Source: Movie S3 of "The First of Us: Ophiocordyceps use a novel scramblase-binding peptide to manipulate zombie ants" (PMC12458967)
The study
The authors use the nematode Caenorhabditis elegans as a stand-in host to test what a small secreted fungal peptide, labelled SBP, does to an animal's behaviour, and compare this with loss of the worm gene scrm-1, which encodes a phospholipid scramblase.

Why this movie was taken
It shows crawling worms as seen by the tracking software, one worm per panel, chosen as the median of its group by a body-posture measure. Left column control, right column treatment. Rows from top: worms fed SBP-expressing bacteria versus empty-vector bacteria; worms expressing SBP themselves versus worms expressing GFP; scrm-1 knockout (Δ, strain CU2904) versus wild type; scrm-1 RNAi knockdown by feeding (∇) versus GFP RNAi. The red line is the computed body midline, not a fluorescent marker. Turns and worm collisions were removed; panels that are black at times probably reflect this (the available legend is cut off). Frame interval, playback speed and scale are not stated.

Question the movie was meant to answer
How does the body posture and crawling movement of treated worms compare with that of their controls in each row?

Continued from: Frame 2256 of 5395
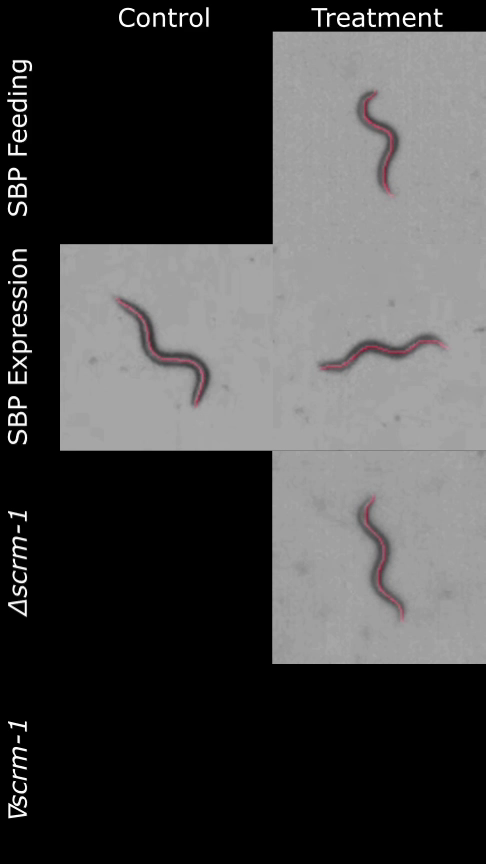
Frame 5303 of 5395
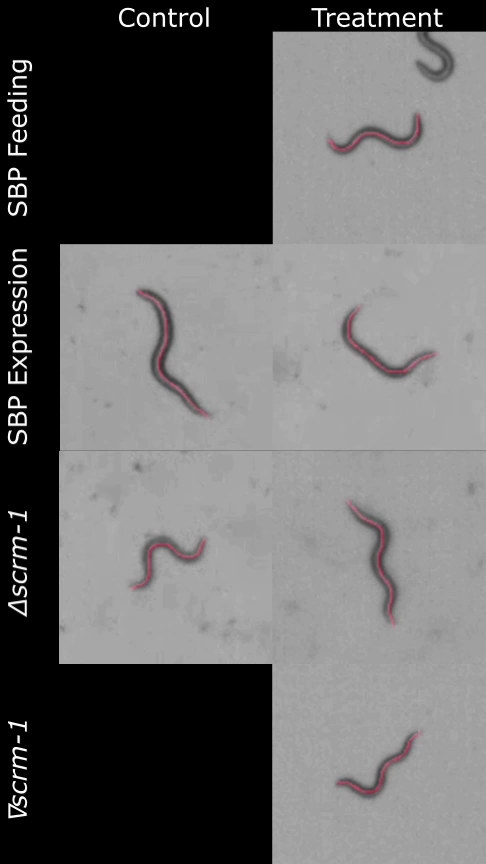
All four treated worms fall into long low-activity states during this stretch, the movie's largest change. At first they crawl. The SBP-expressing worm slows from nearly a body length per 100 frames to about a third, hardly changes posture after about frame 3900, and from about 4300 holds a broad C, moving almost nowhere. The *scrm-1* knockout slows by 3200 and from about 3800 keeps its midbody nearly fixed, while its blunter end, probably the head, keeps swinging. The knockdown worm lies almost still from about 3950 to 4490, then crawls again. The SBP-fed worm passes bends only slowly from about 4000 to 4800, then recovers.

The bends are held, not relaxed, so muscle tone persists while the rhythm stops. In *C. elegans* the stop neuron RIS can produce such a state (PMC6736843); whether it acts here is unknown. The wild type keeps crawling whenever visible, the GFP control keeps bending though it sometimes gains little ground, and the empty-vector control crawls until last seen near 4130. The GFP-RNAi control stays absent, so its row lacks a comparison. Controls are often hidden, and healthy worms also dwell or become quiescent, so one worm per group cannot tie these pauses to treatment.

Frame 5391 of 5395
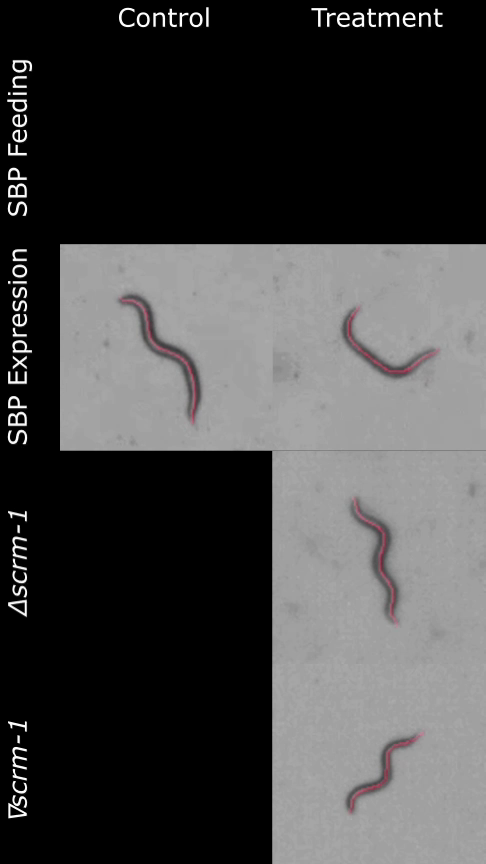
The SBP-expressing worm and the *scrm-1* knockout stay paused, while their controls keep moving. The SBP-expressing worm holds the same broad C beside the same agar patch, with only slight movement at one tip, so this is a sustained posture and not the start of a turn. Its GFP control meanwhile passes bends along its body, swings its leading end from side to side and gains about a third of its length.

The knockout's midbody bends also stay fixed against the agar while one end swings, probably the head searching without a body wave. Its shallow bends here therefore reflect a pause and say little about how strongly it undulates when crawling. The wild-type worm, when visible, slides forward a little as its deep bends pass tailward.

The knockdown worm undulates vigorously and advances by nearly half its length, so its own earlier pause has ended and was reversible. The SBP-fed worm vanishes as a neighbour lies close by, probably through the collision filter. Healthy *C. elegans* also pause, so these bouts alone do not show a locomotor defect. Both animals crawled earlier, but their pauses have lasted more than a thousand frames.

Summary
*C. elegans* crawls by passing alternating dorsal and ventral muscle contractions along its body. Motor neurons drive them, and in other work stretch feedback hands each bend to the next segment (PMC8560089). Six worms held such bends at frame 1; by frame 408 postures had re-formed, ruling out fixed contraction. For roughly the first half of the movie the treated worms crawled, with bends running opposite to travel. Agar marks show the SBP-expressing worm moving about one body length by 1651 and the wild type slipping little by 1827.

Direction control also persisted. Reversals occurred in the SBP-expressing worm (before and after 1101, and from about 2085), the GFP control and SBP-fed worm (by 1651), the knockout (1648–1720), the knockdown worm (1630–1648) and the empty-vector control (before 1937). Several led into gaps and new headings, as expected if a turn was filtered out. The GFP control turned by 1937, the SBP-expressing worm by 1992 and the knockdown worm by 2080.

Later, activity fell in all four treated worms. The knockdown worm was nearly still at about 3950–4490 and the SBP-fed worm slow at about 4000–4800, and both recovered. The knockout (from about 3800) and the SBP-expressing worm (from about 3900) stayed largely still to the end.

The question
The movie answers this partly. Treated worms keep the basic crawl, so none is paralysed from the outset. In the first 3200 frames the knockout bends about 16% less sharply per body length than the wild type. It is also about a fifth longer, but spacing per body length is nearly equal. It cycles faster (about 30 against 52 frames), and more of each wave seems to slip. The SBP-expressing and SBP-fed worms bend about 11% and 8% less than their controls, with wide overlap, and the SBP-expressing worm travels faster than its GFP control while crawling. The knockdown worm goes the other way, but its control mostly dwelled and is not seen after 1270. The strongest movement difference is late: long pauses in treated worms and none as long in visible controls. Single worms, hidden intervals and no time scale prevent conclusions about groups.

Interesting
1. All four treated worms enter a low-activity state in overlapping periods, two lastingly, while holding their bends. Halted rhythm with kept muscle tone resembles the state the RIS stop neuron can impose (PMC6736843). The pauses are clear; the link to treatment is weak, since healthy worms dwell and a GFP-RNAi control nearly stopped (about 1108–1216). Counting pauses in many unfiltered recordings, with RIS imaging or ablation, would test it.

2. The paused knockout's head swings while its midbody stays still (about 3800 to the end). Head and body motor circuits may be separately gated. The event is fairly clear, its link to *scrm-1* uncertain. Calcium imaging of head and ventral-cord motor neurons would test it.

3. The crawling knockout bends less sharply but cycles faster. Losing SCRM-1 might alter proprioceptive thresholds that set when a bend switches sides; larger size or strain background are alternatives. Confidence is low. Length-matched worms and tissue-specific rescue would separate these. The knockdown worm does not share the shallow bends; most *C. elegans* neurons resist feeding RNAi (PMC3820814), so neuron-sensitised RNAi is needed.

